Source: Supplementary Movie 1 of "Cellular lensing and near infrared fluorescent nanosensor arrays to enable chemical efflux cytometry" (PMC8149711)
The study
The authors coat the top and bottom inner surfaces of a microfluidic channel with DNA-wrapped single-walled carbon nanotubes, which fluoresce in the near infrared (about 1-1.25 µm) and dim when they bind hydrogen peroxide. They pass living cells through the channel to study single cells without labelling them.

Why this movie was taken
It belongs to the first description of what cells look like in the coated channel. The cells are unlabelled; the grey signal is near-infrared fluorescence from the nanotube coating, excited with a 561 nm laser from below (20x objective, 0.1 s exposure). The cell is probably a human monocyte (U937 line) in suspension; the movie caption says only "single cell". One panel, greyscale. Printed labels give flow of 1 µL/min and a clock from 0 to 6 s, over 70 frames. No scale bar. The black area at the top is probably outside the coated channel, but no label says so.

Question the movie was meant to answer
What, if anything, does a cell carried by the flow do to the near-infrared image of the coated channel, and does this change as it moves?

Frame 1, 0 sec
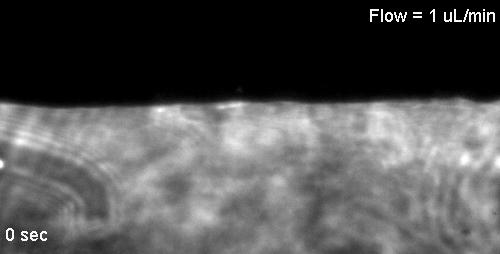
The system is a single living cell, probably a U937 monocyte, carried between two nanotube-coated walls. The cell is unlabelled, so the near-infrared light comes from the nanotubes. A suspended monocyte is roughly spherical, and its protein-rich cytoplasm and nucleus refract light more strongly than the medium, so it could bend the wall's emission or the incoming laser like a small lens. Monocytes also make hydrogen peroxide, through NADPH oxidase and mitochondria. Peroxide escaping the cell could dim nearby nanotubes.

These two influences should behave differently. Refraction acts at once and travels with the cell, whereas peroxide quenching requires release, diffusion and binding, so it could lag or leave a dim trail. The movie tests whether a passing cell alters the image at all, and whether any change keeps pace with it.

For now the coating gives a patchy baseline, probably from uneven nanotube deposition plus optical interference, so static bright patches cannot be taken as cells, nor dark ones as peroxide. No cell outline is clear. A compact, very bright spot cut off at the left edge, beside a curved dark band with fringes, could be a cell entering view; another bright spot sits at the opposite edge. Only movement against the fixed coating would identify either as a cell.

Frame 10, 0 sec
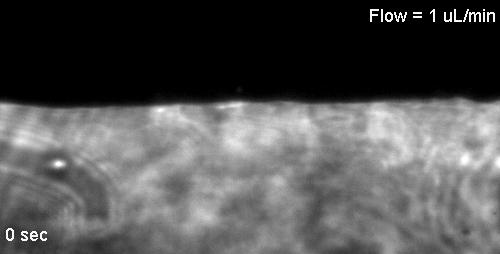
The bright spot is the cell, or more exactly the light it gathers: it advances downstream past the fixed coating without pausing, as expected for a suspended cell that is not adhering to the wall. It also speeds up, its later steps being about half as long again as those in the first half second. Either the flow surged or the cell moved into faster fluid farther from a wall. A dark ring travels with it. Peroxide can only dim these nanotubes, so quenching cannot make the bright centre. The cell body probably acts as a converging lens, drawing near-infrared light into a focus and depleting the zone around it. The spot is therefore not the cell's outline.

The coating behind the cell regains its earlier pattern with no obvious dark trail, which also favours refraction, though weak quenching could go unseen. The focus changes from round to thinner and stretched along the flow just as the steps lengthen. Each 0.1 s exposure lasts about one step, so motion blur is the simplest cause, and the dark band beneath also supplies less light. A turning, slightly non-spherical cell is possible but not needed.

The curved dark band and the spot at the opposite edge stayed put, so neither belongs to this cell.

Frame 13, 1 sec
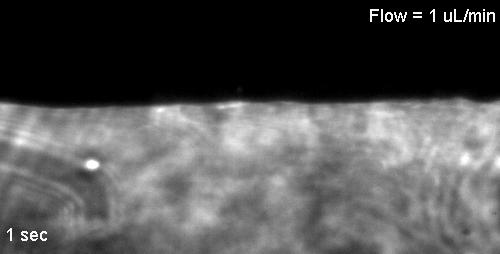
The flow now carries the cell at its fastest so far, in steps nearly twice as long as in the first half second, with hardly any sideways shift and no sign of rolling to a stop or attaching to the wall. At this pace each exposure should smear the focus along the flow, and it begins the interval at its most stretched. As the cell leaves the dark band for the brighter coating, its focus broadens and becomes rounder within a few tenths of a second. This fits a cell body that gathers whatever light is available locally: the coating beneath brightens by about a third meanwhile. The centre is saturated, as it was on entry, so its true brightening cannot be compared with the wall's, and no turn or height change needs to be inferred.

The dark surround keeps pace. It looks deeper on the side away from the channel edge, but that side lies over the dark band; compared with the coating beneath, both flanks lose about a third of their light, as a roughly symmetric lens would produce. Behind the cell, the band's earlier grey level returns almost at once. Peroxide would have to unbind equally fast to match that, making refraction the simpler explanation.

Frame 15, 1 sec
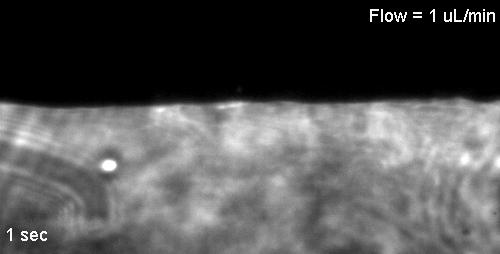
The cell slows from its surge, its steps about a fifth shorter than just before, as it reaches the outer border of the curved dark band and comes to lie mostly against brighter coating. Its dark surround is becoming a clearer ring, which fits a roughly spherical body redirecting light from around itself into the focus. The focus has also grown wider and rounder. Less motion blur and more wall emission to gather would both do this, although saturation exaggerates its apparent size.

The shadow away from the channel edge looks weaker and the edge-facing side more distinct as the band slips from beneath the cell. Measured against the coating below, both flanks still lose about a third of their light, so the wall changed more than the cell. The ring is shallower upstream and downstream, where blur spreads the bright focus over it.

The ring is not drawn out behind the cell; it is weakest there. Peroxide lingering in slower fluid near the walls would be expected to dim the upstream side most, so refraction remains favoured, without excluding weak quenching.

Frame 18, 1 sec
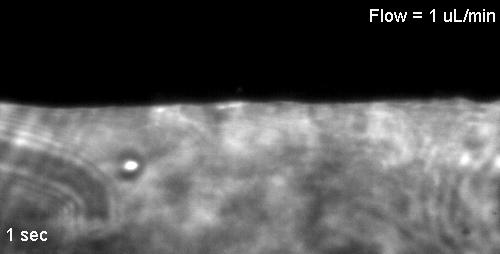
The cell has cleared the dark band and goes on as a passive suspended particle, but its pace drops by roughly a quarter, with almost no sideways drift. Against more uniform coating, its dark surround now reads as a nearly complete ring, with each flank losing a little over a third of the wall's light.

The ring is weakest directly upstream, where a faint lighter streak lies. This streak could be fixed coating or light scattered by the cell, but a lingering peroxide wake should dim that side.

The focus has become smaller without the coating around it dimming much, so local illumination alone does not explain its size. It goes from oval to nearly round about when the cell is slowest, then back to a slightly tilted oval. Motion during each 0.1 s exposure should stretch the focus more when the cell moves faster, so changing speed explains much of this. A shift in height could change speed and focus together, and a slightly non-spherical cell turning in shear is possible, but neither is required, and saturation blurs the comparison.

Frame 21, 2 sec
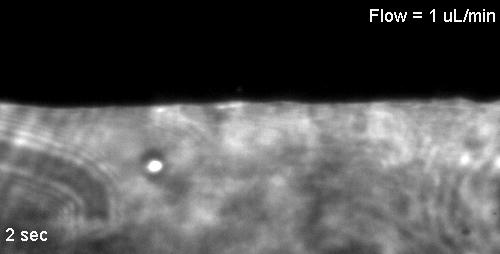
The cell speeds up and then eases again as the flow carries it on, and its focus changes with its pace: drawn out along the flow at first, then shorter and rounder as the steps shorten. Motion blur during each exposure probably accounts for most of this reversal, with slightly brighter coating beneath adding to the fuller focus. A tumbling, slightly non-spherical monocyte is no longer needed to explain it, though one saturated focus cannot exclude it. A change of height could also alter both speed and focus.

The dark ring looks lopsided, deepest toward the channel edge. Darker coating lies on that side and brighter coating on the other; compared with the wall beneath, the flank away from the edge actually loses the larger share of light. The visible imbalance therefore belongs mainly to the wall rather than to a tilted cell.

The lighter streak upstream stays beside the dark band as the cell leaves, so it was probably fixed coating rather than scattered light. No dim wake replaces the cell, again giving no sign of lasting peroxide quenching.

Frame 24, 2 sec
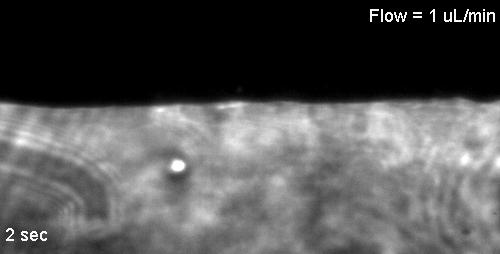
The cell keeps taking a similar share of light from its surroundings, about a third on each flank, while the wall beneath makes its shadow appear to change sides. The flow carries it passively, in near-even steps and hardly any sideways shift. The dark surround looked deepest toward the edge; both sides then darken, and it ends deepest on the opposite side as the cell moves onto a patch of coating that was already darker there. Relative to that coating, neither flank's loss changes much, so no turn of the cell is needed. The focus also varies only slightly in shape, as expected while the pace, and so the motion blur, stays similar.

On the edge-facing side, a faint dark arc seems to trail upstream, overlapping where the shadow lay a moment ago. The same grey streak lay there before the cell arrived and is already close to its earlier level, so it is fixed coating rather than a peroxide trail. Coating directly behind the cell remains bright, so a broad wake of quenching is not seen either.

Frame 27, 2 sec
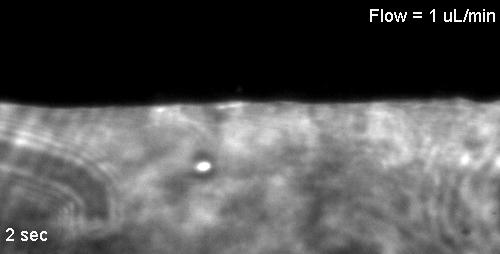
The cell leaves the darker patch of coating behind and carries only a compact dark ring, which separates its own optical effect from the wall beneath it. The broad shadow on the side away from the channel edge stays put as the cell moves on, confirming that it was mostly fixed coating already dark before the cell arrived. The ring now shows on both flanks, each losing about a third of the wall's light.

The upstream arc splits: the part touching the cell moves with it, while a faint dark smudge remains. That smudge had the same grey level before the cell came, so it is uneven coating rather than lingering peroxide quenching. Coating directly behind the cell is bright too.

The cell quickens by about a fifth, and its focus changes from nearly round to an oval stretched along the flow. Faster movement during each exposure probably explains this, and also why the ring looks shallower upstream and downstream, where the smeared focus covers it. A turn or height change is not excluded, but saturation limits how far the shape can be read.

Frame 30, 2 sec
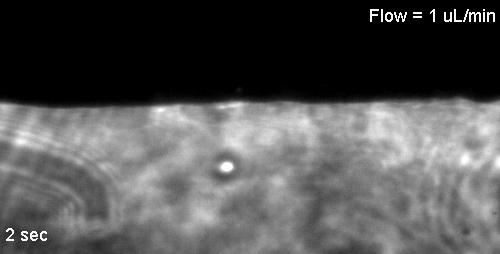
The cell's dark ring closes more evenly around its focus as the flow slows it by roughly a fifth from its recent burst. The upstream and downstream arcs deepen, while both flanks keep losing about a third of the wall's light. Slower movement smears the bright focus less, uncovering more of the ring ahead and behind, so the cell need not have become a more symmetric lens. Light redistributed by a roughly spherical body would produce such a ring, and it moves with the cell. Uneven coating underneath still contributes to its contrast.

The focus shortens along the flow and becomes rounder with the same slowing, as less motion blur would predict. The cell still moves a good part of the focus's length during each exposure, so the unblurred focus is probably close to round. A turn or height change remains possible, limited by saturation.

The dark patch behind, on the side away from the edge, stays put as fixed coating. The coating the cell just left returns to grey without a visible wake, so any lasting peroxide quenching is again too weak to see.

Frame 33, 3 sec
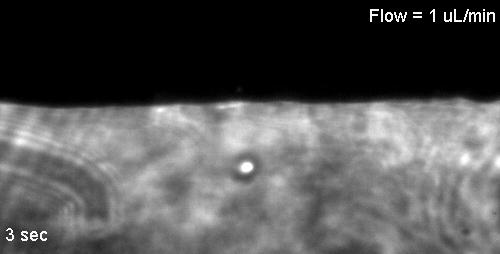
The cell keeps redirecting light within a compact zone as the flow slows it to its gentlest pace since the first half second. With least motion blur, its focus is now nearly round and its ring most complete, though still shallower upstream and downstream than on the flanks. The flank away from the edge looks deepest at the end, but the coating there is dimmer; both flanks lose about a third of the light beneath them, so the lens itself stays balanced.

The ring's narrow width adds evidence against peroxide. Small molecules like peroxide typically diffuse tens of micrometres in a few tenths of a second, more than a monocyte's diameter, so released peroxide should give a broad, soft dimming. A compact ring hugging the focus fits refraction better, although there is no scale bar to test this.

The focus ends as a slightly tilted oval. Blur along the flow would not tilt it, so the cell or the lighting has some asymmetry. Earlier ovals leaned the same way but less, and blur would have masked the lean, so turning is not needed to explain it. Only a faint grey area lies upstream, with no distinct wake.

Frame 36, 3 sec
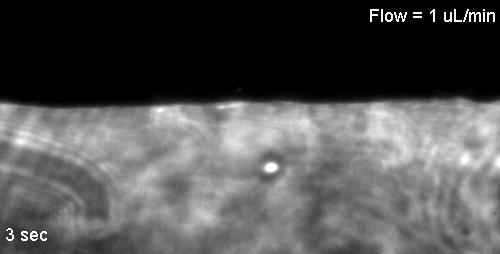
The cell surges and then slows again: one step is nearly half as long again as the last, and the next two shorten in turn. Its focus stretches with the surge, rounds up as the cell slows, then lengthens slightly once more. The ring meanwhile opens upstream and downstream, leaving two dark lobes on the flanks. Both changes are what motion blur should do, because a smeared focus covers the ring ahead and behind. The last small lengthening is less clearly tied to speed, so a slight turn or height change remains possible. The lobe that looks deeper moves from the flank away from the edge toward the edge-facing one, but each lobe keeps losing about a third of the light beneath it, so uneven coating explains that shift.

The later, shorter steps could be read as the cell nearing slower fluid by a wall, but following a surge they more simply suggest unsteady flow.

The ring now reaches a small bright patch of coating just ahead, on the side away from the edge, and the patch looks less distinct. If refraction is responsible, it should recover once the cell passes; lasting peroxide quenching would keep it dim. Upstream, the coating just vacated is faintly grey, with no clear wake.

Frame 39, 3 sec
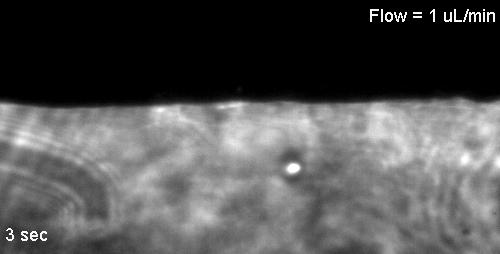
The cell shows no sign of being captured by a wall. It advances at close to its average pace so far, at the same distance from the channel edge, so the slight slowing I noted earlier was probably not sustained.

The cell's dark surround becomes lopsided again, forming a deep cap on the edge-facing flank. A darker smear of coating lay just ahead on that side before the cell arrived, so its optical shadow is probably adding to an already dim area. The focus flattens along the flow, then fills out into a tilted oval. A turning, slightly non-spherical cell could contribute, though uneven coating and saturation keep that a guess.

The coating where the ring sat a moment ago is back to grey. A lighter patch also emerges upstream, on the side away from the edge, roughly where the bright patch had faded. If it is the same patch, recovery within a few tenths of a second favours refraction over lasting peroxide quenching, but light refracted by the cell could also brighten that spot.

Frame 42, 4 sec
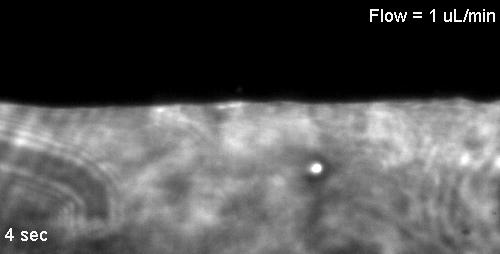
The cell stays a passive passenger in the flow, slowing slightly at the end, with almost no sideways shift and no sign of wall capture. The coating it passed now helps separate refraction from peroxide: the light patch upstream, on the side away from the edge, stays put and is back within a few percent of its earlier brightness as the cell leaves. It is therefore probably the fixed patch recovering, not light thrown there by the cell, which weakens lasting quenching as the cause of its fading.

The cell's deep edge-facing shadow softens, and its ring ends darkest downstream and on the flank away from the edge. A dark patch of coating already lay just ahead, so the wall probably supplies this shift: relative to it, both flanks still lose about a third. Where the edge-facing shadow lay, only a diffuse grey remains. It still lies within the soft outer margin of the ring, so it says nothing yet about quenching.

The focus goes from an oval to smaller and rounder. Slower movement should blur it less, and the dimmer coating beneath gives it less light to gather, so a turn or height change is possible but not needed.

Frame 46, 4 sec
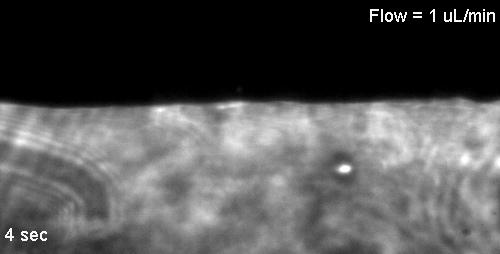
The flow slows the cell to a crawl by its own standard, then speeds it up by nearly half, and the light it gathers changes with it. While slow and over the darkest coating on its recent path, the focus shrinks to a small, compact spot. As the cell accelerates, the focus lengthens along the flow, while the ring weakens upstream and leaves two dark lobes on the flanks. A similar pairing appeared about a second ago, over different coating and likewise with a surge in speed. Motion blur, which smears the bright focus over the ring ahead and behind, is therefore the simplest common cause. A slightly non-spherical cell turning in shear remains possible, but the pairing no longer argues for it.

The two flanks keep losing about a third of the light beneath them throughout, so the cell's lens is stable even though the wall makes the lobes look uneven.

The dark streak away from the edge stays put as the cell leaves, so it is fixed coating. The track directly behind returns to grey, again without a distinct peroxide wake.

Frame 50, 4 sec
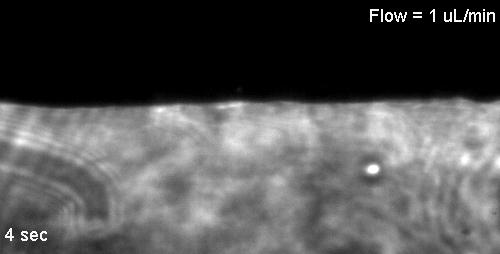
The cell's lens effect changes from a stretched focus to a fuller, rounder one while the flow carries it on a little more slowly, in almost equal steps and with hardly any sideways shift. The focus first tapers on its upstream side, then loses much of that tail, and the ring fills in ahead and behind. Slightly slower movement and brighter coating beneath could produce most of this. Steady blur alone should not favour the upstream end, so uneven illumination, a lag in the camera after so bright a spot, or an asymmetric cell may add to the tail; saturation prevents a choice.

The dark ring looks deepest on the flank away from the edge, increasingly so as the other flank lightens. The cell is now beside a brighter patch of coating on the edge-facing side, and both flanks still lose about a third of the light beneath them, so the wall explains the contrast without any turning.

The broad grey area behind stays put and does not extend along the new track. It is the fixed dark coating noted before, with no sign of added quenching.

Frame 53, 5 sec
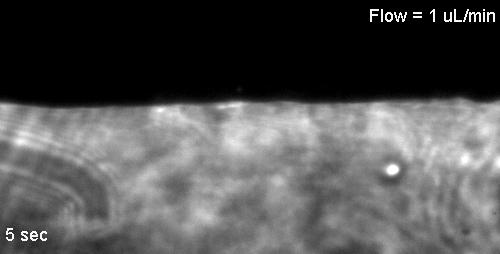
The cell keeps removing light from its surroundings as it moves onto brighter wall, in near-even, gradually shortening steps and with hardly any sideways shift. Its ring now reaches the tip of the bright coating patch on the edge-facing side, and that tip loses about a quarter of its brightness. If refraction is responsible, the tip should recover once the cell passes.

The ring looks deepest on the flank away from the edge because the wall is much dimmer there than beneath the edge-facing flank. Compared with the coating below, both flanks lose about a third of their light, so a bright wall shows through the shadow without the lens being lopsided. Neither uneven illumination nor an asymmetric cell is needed for this.

The focus swells slightly, then shrinks back, keeping the same gentle tilt as before, with a faint soft margin upstream. A small turn or height change is possible, though saturation makes size unreliable and a fixed lean argues against continuous tumbling. The coating just vacated returns to grey, again without a visible peroxide wake.

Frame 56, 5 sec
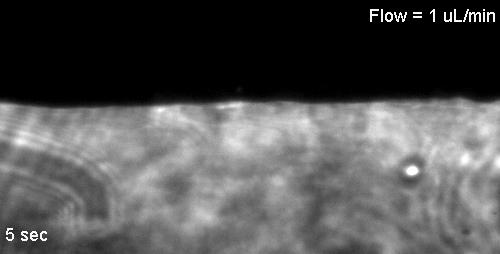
The flow slows the cell further, and its lens effect stays balanced as it crosses brighter coating with hardly any sideways shift. Its ring looks deepest on the flank away from the edge at first, then the edge-facing, downstream side becomes more distinct until the ring nearly encloses the focus. The wall on that side fades from bright to grey as the cell advances, while both flanks keep losing about a third of the light beneath them. Uneven coating therefore explains the change, and no turn of the cell is needed.

The coating just upstream on the edge-facing side, shaded at first, lightens within a few tenths of a second as the cell leaves, coming back to within about 5% of its earlier level. This largely meets the recovery test and again favours refraction over lasting peroxide quenching, though weak quenching remains possible.

The focus keeps a similar oval shape and its lean lessens only at the end. That could accompany a slight turn, but saturation makes the small change weak evidence.

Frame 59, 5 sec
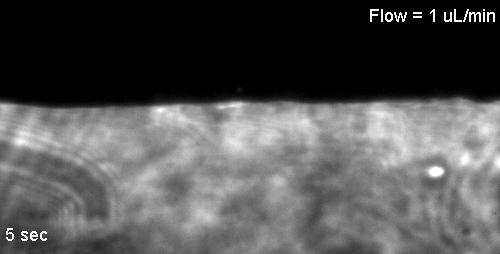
The flow speeds the cell up again, by about half over its slowest recent step, and its pattern stretches with it: the focus lengthens along the flow and stays long while the next step is nearly as large. The nearly closed ring opens upstream and downstream, leaving dark lobes on both flanks. This is another pairing of a stretched focus with two lobes, after those in the third and fourth seconds, each over different coating and each with a surge in speed. Motion blur is therefore a better explanation than a monocyte turning in shear. What repeats is probably the unsteady flow; syringe pumps driven by step motors are known to fluctuate at low flow rates (PMC7231304), though the pump used here is not stated.

The cell's path runs almost parallel to the channel edge. Behind it, the light coating beneath the former edge-facing ring brightens again, further meeting the recovery test for refraction. A faint grey arc trails upstream of the edge-facing lobe; the outer margin of the ring, uneven coating or weak peroxide quenching could explain it, the last two only if it stays put.

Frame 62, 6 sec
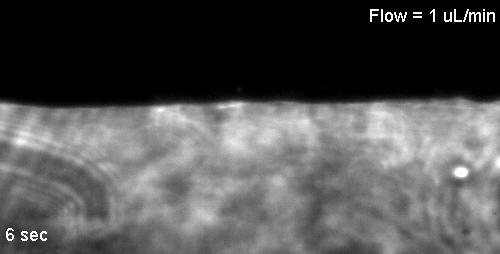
The cell's lens effect now erases a bright patch of wall just ahead on its edge-facing side. The patch stays fixed and bright as the cell approaches, shrinks only when the dark ring touches it, and is lost in the ring within a few tenths of a second. Peroxide diffusing ahead of the cell would be expected to dim it earlier and more gradually, so light being redirected in the compact ring fits better. Recovery after the cell passes would be the stronger test.

The faint grey arc I left open does not persist: lighter streaks now lie where it and the edge-facing lobe had been, at the brightness they had before the cell came. That rules out fixed dark coating and leaves no sign of lasting quenching there.

The flow still carries the cell on, somewhat unevenly, with hardly any sideways shift. Its focus loses its upstream taper and becomes slightly fuller. The shadow on the edge-facing flank looks paler as that side crosses brighter wall, leaving the opposite flank clearly deepest, but both keep losing about a third or slightly more of the light beneath them. The change therefore comes from patchy coating and gives no evidence of a turn.

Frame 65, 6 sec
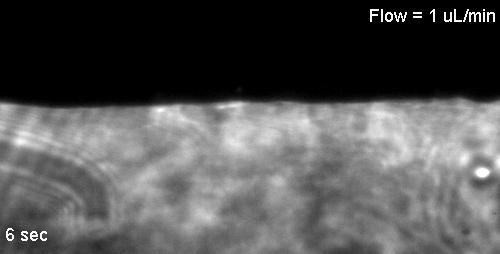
The cell's lens effect passes the recovery test I set: a bright patch of coating, probably the one just lost in the ring, shines again at the ring's upstream, edge-facing border. It stays hidden while the ring covers it and regains about nine tenths of its brightness within some two tenths of a second once the ring moves off. Peroxide bound to the nanotubes would have to release that fast, and just at the ring's border, so refraction is favoured. Light bent outward by the cell could also brighten the patch; if so, it should dim as the cell leaves.

The ring closes more evenly around the focus, its edge-facing side becoming distinct, though it stays deepest on the opposite flank. The focus remains a similar oval meanwhile, so changing wall light beneath probably explains this better than a turning cell, and ring shape alone is weak evidence of tumbling.

The flow still carries the cell on, in slightly uneven steps, now close to the fixed bright spot at the far edge, with no dim wake behind.

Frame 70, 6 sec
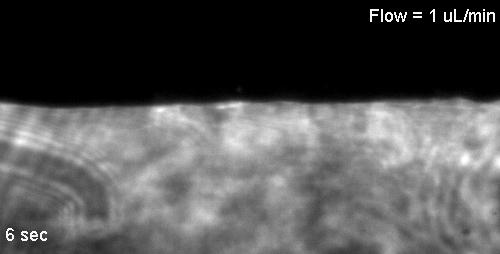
The flow carries the cell out of view, and its lens effect leaves with it: the focus exits first, its trailing dark border a frame later, with no sign of capture by the wall. The bright coating patch upstream stays put and bright after the cell has gone. Light bent outward by the cell, the alternative I left open, would have faded, so this is fixed coating recovering.

The fixed bright spot at the far edge repeats the test: it disappears as the ring reaches it and returns within about two tenths of a second of the cell leaving. A dim patch toward the channel edge also remains, so it belongs to the wall.

Over this passage, the cell mainly redirects light, probably through its higher refractive index, and leaves no lasting visible mark: along its track the coating is on average back within a few tenths of a percent of its earlier brightness about 0.4 s after the cell passes. Peroxide release is not excluded; quenching could be too weak or brief to see here. The stretching of the focus mostly follows changes in the cell's speed, so tumbling is not needed to explain it.

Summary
The nanotube-coated walls supply the near-infrared light, and an unlabelled cell, probably a U937 monocyte, bends that light as flow carries it past. Its cytoplasm and nucleus probably refract more strongly than the medium, so the cell gathers light into a bright focus and depletes a ring around it.

The focus and its dark surround enter at 0 s. The cell nearly doubles its speed as it crosses a dark band at about 1 s, slows again, and from 1.5 to 6 s crosses the field in smaller, irregular surges without stopping or attaching to a wall. Its focus stretches along the flow when it speeds up and rounds when it slows. The ring takes about a third of the wall's light on each flank throughout, less upstream and downstream. Near 6 s the ring hides bright fixed patches of coating, which mostly return within about 0.2 s of its passing. The cell then leaves and the coating looks as it did at 0 s. Peroxide can only dim these nanotubes, so it cannot make the focus. No dim trail appears: on average the track is back within a few tenths of a percent of its earlier brightness about 0.4 s after the cell passes, although weaker or briefer quenching could be missed.

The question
The cell adds a compact bright focus with a dark surround to the image, and both travel with it. The movie answers this clearly: the frames at 2, 3 and 5 s show the same pattern over different coating, and those at 0 and 6 s show the wall unchanged. The pattern looks different on the way, but mostly for outside reasons. The focus varies between round and oval largely with the cell's speed, as motion blur in 0.1 s exposures predicts. The deepest shadow seems to change sides (toward the edge at 2 s, away from it at 5 s) because the coating beneath is patchy; each flank's share of lost light barely changes. Refraction is strongly favoured, but one cell without a control cannot exclude weak peroxide quenching.

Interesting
First, the cell's speed is unsteady although the label gives one flow rate. Syringe pumps driven by step motors are known to fluctuate at low rates (PMC7231304), but the pump here is not stated, and a cell moving between slower and faster layers would also change speed. Tracking several cells at once would separate these: a pump pulse should move all of them together. A small lean of the focus, nearly always the same way, suggests a fixed asymmetry of cell or lighting rather than tumbling; confidence is low, and shorter, unsaturated exposures with round beads as controls would test it.

Second, the first and later frames together show a slow drift away from the channel edge, by about a sixth of the starting distance. Hydrodynamic lift on a deformable cell could cause it, but the path is nearly straight, so flow slightly oblique to the visible edge is at least as likely. Tracking rigid beads and stiffened cells at several flow rates would separate these.

Third, the focus and ring may report the cell's size and internal density. That they reflect optical properties is likely; that they can measure density is a guess, and any such measure would need to divide out the coating and the motion blur. Matching the medium's refractive index should weaken both, and quantitative phase imaging of the same cells could calibrate them. Adding catalase would check for a peroxide contribution.

